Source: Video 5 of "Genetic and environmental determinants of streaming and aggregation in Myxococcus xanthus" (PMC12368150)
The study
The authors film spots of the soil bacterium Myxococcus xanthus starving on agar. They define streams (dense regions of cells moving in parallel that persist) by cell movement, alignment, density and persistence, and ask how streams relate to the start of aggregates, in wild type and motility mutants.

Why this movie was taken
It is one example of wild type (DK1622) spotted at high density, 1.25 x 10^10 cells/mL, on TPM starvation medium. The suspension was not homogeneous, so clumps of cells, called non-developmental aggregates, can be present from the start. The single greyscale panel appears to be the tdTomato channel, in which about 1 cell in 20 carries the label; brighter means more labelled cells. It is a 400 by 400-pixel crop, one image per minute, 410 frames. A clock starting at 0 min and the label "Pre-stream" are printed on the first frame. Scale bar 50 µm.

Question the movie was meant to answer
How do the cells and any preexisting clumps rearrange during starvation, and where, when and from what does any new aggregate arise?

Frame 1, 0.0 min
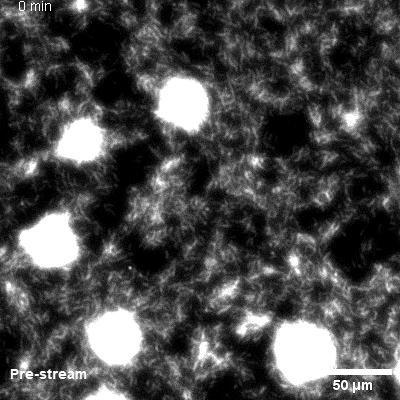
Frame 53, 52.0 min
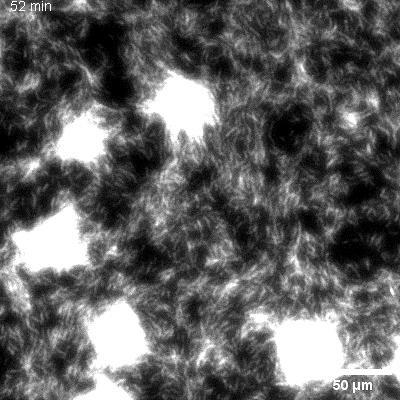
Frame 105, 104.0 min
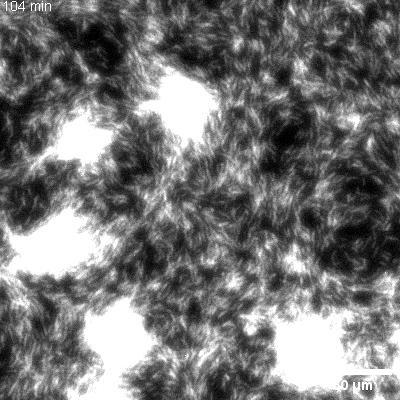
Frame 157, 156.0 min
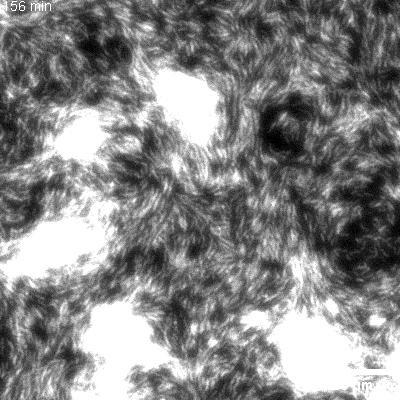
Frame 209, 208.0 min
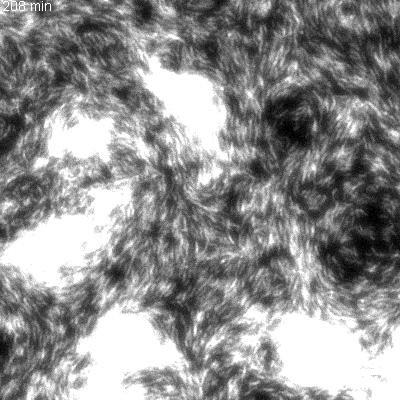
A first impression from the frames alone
A label-poor region stays in place for the whole movie, with cells arranged in concentric arcs: possibly a whorl around something hidden. Seen: this region is dark at 0 min and still darker than its surroundings at 409 min, although motile cells lie all around it. From about 156 min, and clearly at 233-268 min, labelled cells follow its rim and form arcs inside it. Around 303-312 min a small bright curl lies inside, and small loops are visible at 379-409 min. Established: gliding at micrometres per minute could cross this distance many times, and cells can circulate around mounds. Inference: this may not be an empty gap. It could be a clump or mound of mostly unlabelled cells, a slow orientation vortex, or a physical patch of different film or matrix. If labelled and unlabelled cultures clumped before mixing, saturated clumps and dark holes could be the same kind of object with different label content. Reading brightness as density would then be unsafe. The notes treat the region only as a stream boundary.

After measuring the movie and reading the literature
A lasting dark patch ringed by aligned bacteria
In one movie of starving bacteria, a patch poor in glowing cells stays put for over five hours with cells lying in arcs around it; the paper's phase-contrast thumbnails show a fixed structure there, no net rotation was measured, and what the patch is made of remains untested.

First, the limits. This is one patch in one movie, cut by the image edge. No raw all-cell image, height map, dead-cell stain or single-cell tracks were available, so neither its make-up nor its effect on the cells could be tested. And darkness does not in general predict arcs: only 5 of 17 dark minima in four other high-density movies had strong tangential order, in three of the four movies.

The patch is real. It is present in the first frame and ranks in the darkest 0.6-1.8% of the field at all 17 frames sampled up to 320 min, while labelled cells slowly enter it. After about 340 min it merges into a wide dark zone, so 'the whole movie' overstates it. A smaller spot at (290,130) has a similar history, and the whole film keeps a fading memory of its starting pattern.

Cells do lie in concentric arcs. With contrast normalised and saturated pixels masked, tangential order rises from 0.125 to 0.257 at 240-270 min, and is the highest in the field in 5 of 14 windows, 180-330 min. The cells do not circulate on balance: net tangential speed was 0.004 px/min with a block SD of 0.09, while an injected rotation of about 0.8 px/min was recovered. One window had a lag asymmetry of -0.14, but the second patch reached 0.13. Back-and-forth traffic along the arcs would fit, and the paper reports such movement at high density.

Figure 3J gives phase contrast of this field. By eye, rounded textured structures sit at the patch and at the smaller spot in all three panels up to 300-329 min, and are not recognisable at 350-379. Against a simple rule, only these 2 of 17 early dark minima were matched, some textured areas are not dark, and much of the film with other dark minima looks smooth.

So a physical heterogeneity at this site is the best reading, about 70%. An earlier paper attributes dark regions at raised density to dead cells and debris that vanish as aggregates form; a thin spot fits equally well. A clump of unlabelled living cells cannot be excluded. Known work ties holes to -1/2 defects, unlike a patch present from the start.

What is left as new is small: a measured, lasting tangential ring at one such patch, with similar rings at a minority of dark spots elsewhere. The paper prints the structure but does not discuss it. Dark areas in these movies should be checked against phase images before being read as gaps.

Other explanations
1. Clump of mostly unlabelled living cells (about 15%). For: labelled and unlabelled strains mixed 1:20 and suspensions held clumps; some bright clumps, e.g. (115,337), show no obvious phase partner by eye; a phase structure is present. Against: the patch does not spread as the bright clumps do. Not excluded by a one-colour label; the haze test (p10 0, median 1 at frame 0) is blunted by black clipping.
2. Chance label-poor area or passive orientation defect with no object behind it (about 10%). For: the whole field keeps its initial pattern and many dark minima have neither phase texture nor arcs. Against: the phase structure at this site.
3. Net-rotating vortex (under 5%): tangential speed not distinguishable from zero with a working positive control. Balanced two-way traffic along the arcs is not excluded.
4. Display artefact (under 5%): clipping exaggerates early contrast, but the patch persists to about 330 min when black clipping is nearly nil.

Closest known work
PMC8468851 (opened, passages) is nearest: same organism, dark regions in fluorescence at doubled density are dead cells and debris that disappear as aggregates form. Left as new: persistence and a tangential ring measured round one such patch.
PMC11754464 (opened, passages): nematic defects in M. xanthus; +1/2 defects favour layers, -1/2 defects favour holes. Differs: here a patch present from the first frame carries a +1-like ring.
PMC13469578 (abstract only): nematic order and holes in animal cell monolayers.
PMC12368150, the source (opened): prints the structure in Fig. 3J without comment. Fruiting-body orbit and layer-edge literature was searched but no matching paper was found or opened.

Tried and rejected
Net circulation: not found by polar kymograph, lag asymmetry or subpixel tangential correlation; injected rotation recovered. First tangential map dominated by saturated clump edges, replaced. Tangential motion apart from cell elongation: not separable, since lag 0 is elongated too. Haze test for an unlabelled clump: inconclusive, blacks clipped. Dark minima as a general predictor of arcs: weak; mean percentile at 150-300 min 0.61 (n=3), 0.90 (6), 0.64 (3), 0.89 (5), 0.72 (3) for main and Videos 2-5, brightness-order correlation only -0.23 to -0.36 for Videos 2-5 and -0.25 for main; 2 of the 3 main minima scored only 0.67 and 0.18. (The patch itself falls outside that list because its minimum lies at the image edge.) Figure-to-movie registration was by eye; the figure file could not be computed on.

